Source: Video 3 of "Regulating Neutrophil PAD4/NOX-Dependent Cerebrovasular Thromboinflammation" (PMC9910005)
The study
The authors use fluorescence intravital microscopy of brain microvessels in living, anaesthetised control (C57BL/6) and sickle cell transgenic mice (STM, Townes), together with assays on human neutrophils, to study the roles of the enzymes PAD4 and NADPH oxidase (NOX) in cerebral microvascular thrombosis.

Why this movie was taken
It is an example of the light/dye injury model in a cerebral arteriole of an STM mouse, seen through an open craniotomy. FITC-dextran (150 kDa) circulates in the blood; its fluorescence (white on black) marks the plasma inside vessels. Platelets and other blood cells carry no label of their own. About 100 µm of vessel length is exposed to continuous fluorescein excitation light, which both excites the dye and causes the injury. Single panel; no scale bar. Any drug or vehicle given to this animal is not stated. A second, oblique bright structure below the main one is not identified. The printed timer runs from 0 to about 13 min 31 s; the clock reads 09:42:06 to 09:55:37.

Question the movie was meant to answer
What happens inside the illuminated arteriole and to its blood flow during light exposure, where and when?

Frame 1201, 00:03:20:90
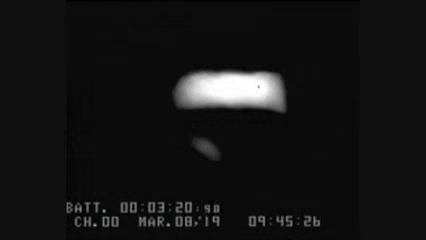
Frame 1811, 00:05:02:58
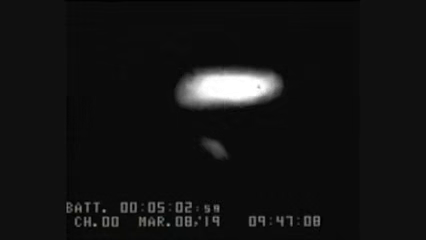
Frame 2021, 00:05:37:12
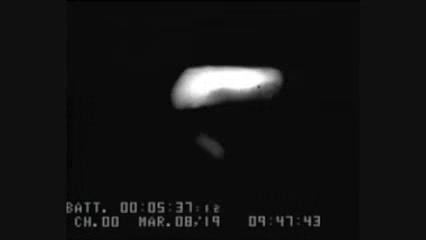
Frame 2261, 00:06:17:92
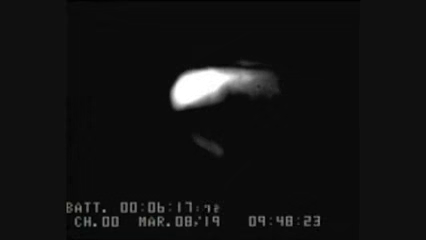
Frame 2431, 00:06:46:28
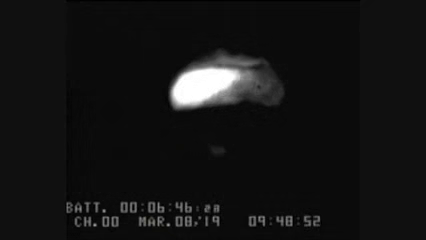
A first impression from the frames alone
An aggregate appears to creep along the wall at about 1-2 µm/s and leave the lit segment. Seen: an indentation appears mid-segment about 4:28, is a smooth concavity at 4:38, becomes an oblique wedge at the far corner by about 5:00, and is much smaller by 5:05. Inference: the mass stays in contact with the wall while blood drags it, so it slides or rolls far more slowly than typical arteriolar blood. That suggests weak, rapidly renewed bonds (for example GPIb-VWF) or a front that grows on one side and erodes on the other. Successive new deposits could mimic travel.

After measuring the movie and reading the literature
Clot bulges creep downstream along injured brain vessels
In a light-injured brain arteriole of a sickle cell mouse, one clot bulge first stretched downstream while its upstream edge held still, then its upstream edge shifted along the wall at about 1.5 micrometres per second and more than half of it vanished near the end of the lit stretch; whether the same cells moved cannot be told.

No cell is labelled and only every 9th frame is available, so this report can say how the clot outline moved, not whether the same platelets moved. That decisive test cannot be run here.

The arteriole is bright plasma, and a clot appears as a bite out of its edge. The mid-segment wall is quiet until about frame 1570. A bulge then forms near x 226-235, deepens, and is a corner wedge by 1783. Inward area rises from 8 to over 200 px² and falls to 68. The sighting is real: one tracked event, with one smaller unfitted predecessor.

The proposed kymograph gives a sloped band rather than separate notches. A blind lag scan agrees: best match at +1 px/s here, nothing before onset, nothing on the opposite wall. But it is not a steady creep. For about 15 s the upstream face stays put (-0.09±0.20 px/s) while the downstream boundary near the wall advances ~1.3 µm/s. Then the upstream face moves ~25 px at ~1.3-1.8 µm/s, also when only bright-phase frames are compared. The bulge grows until 1783 and loses over half its area by 1801. A corner deposit stays, so it only partly left the lit segment.

Some measurements resist a sliding account. The two edges do not move together, the mass grows, and the near-wall foot is at 219-220 in two late frames, so a base may remain.

In the STM venule, 2 of 3 upper-wall events travel at ~1.3-1.7 µm/s; the first keeps its width and clears its starting site, though it grows and its leading edge is slower. In the control arteriole 1 of 14 windows shows clear travel. In the control venule scans peak at zero. With one mouse per movie, nothing follows about sickle disease or vessel type.

My reading is anchored downstream growth, then loss of the upstream hold and displacement with partial shedding (~65%). Downstream addition with upstream erosion remains a serious rival (~25%). GPIb-VWF bonds are untested.

The paper plots only onset and cessation times; its stills from this movie skip the event. Rolling aggregates on VWF and flow-moved platelets on a thrombus are known. What is left is a measured instance in this model.

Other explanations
1. Front remodelling only: cells attach downstream and erode upstream, no mass slides, ~25%. For: fixed upstream face early, growth in transit, foot of the bulge may persist. Against: near-constant width and site clearing in video 4, which are awkward but not excluding.
2. Separate successive deposits mimicking travel, ~5%. For: 1.5 s sampling, repeated cycles. Against: continuous oblique band, scan peak away from zero.
3. Tissue drift or focus change, ~3%. For: periodic dim/bright change, up to 10 px jitter; side vessel in video 4 shifts up to 4.4 px at frame 750. Against: reference vessel <3 px here, opposite wall and pre-onset scan flat.
4. Travelling local contraction of the wall, ~2%. For: unlabelled shadow. Against: one-sided, grey textured wedge, similar in a venule.

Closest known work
Nearest: PMC6763557 (opened at passages), a review reporting 'large rolling aggregates' on immobilised VWF at extreme shear. Same: aggregates moving on a surface. Differs: extreme shear; no light injury in the passage read.
PMC4627739 (opened at passages): arteriolar thrombus model with a term for platelets moved along the thrombus by flow, giving torch-like downstream growth. Same: downstream extension. Differs: a model; no detached bulge in passages read.
PMC4284388 (opened at passages): single-platelet translocation on VWF; its reference list includes translocation in stimulated veins.
PMC7697101 (opened at passages): same light/dye model in STM; onset and cessation times in passages read.
PMC4561902 (opened at passages): photochemical thrombosis in cerebral arterioles with labelled platelets; transient adhesion and build-up.
Left as new: only the measured speeds and the two-stage course in this light/dye model. Ten searches, open literature only; older embolisation papers were not reachable.

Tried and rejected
First intensity kymograph used rows outside the vessel, redone. Peak position was captured by the corner deposit and dust tracking failed. Area centroid was noisy and failed late. Third video 4 event gave no forward slope in two fits. Thirteen of 14 control-arteriole windows gave no clear forward travel, one with a backward value of -1.29±0.44 px/s caused by peak jumping or regrowth. An earlier wider control window, 3031-3121, gave 2.38±0.26 px/s with the lead edge at 1.41±0.23, limited by the window edge. Drift, duplicates and separate notches were tested and do not explain the track. Flow speed, bond type and cell identity cannot be measured.

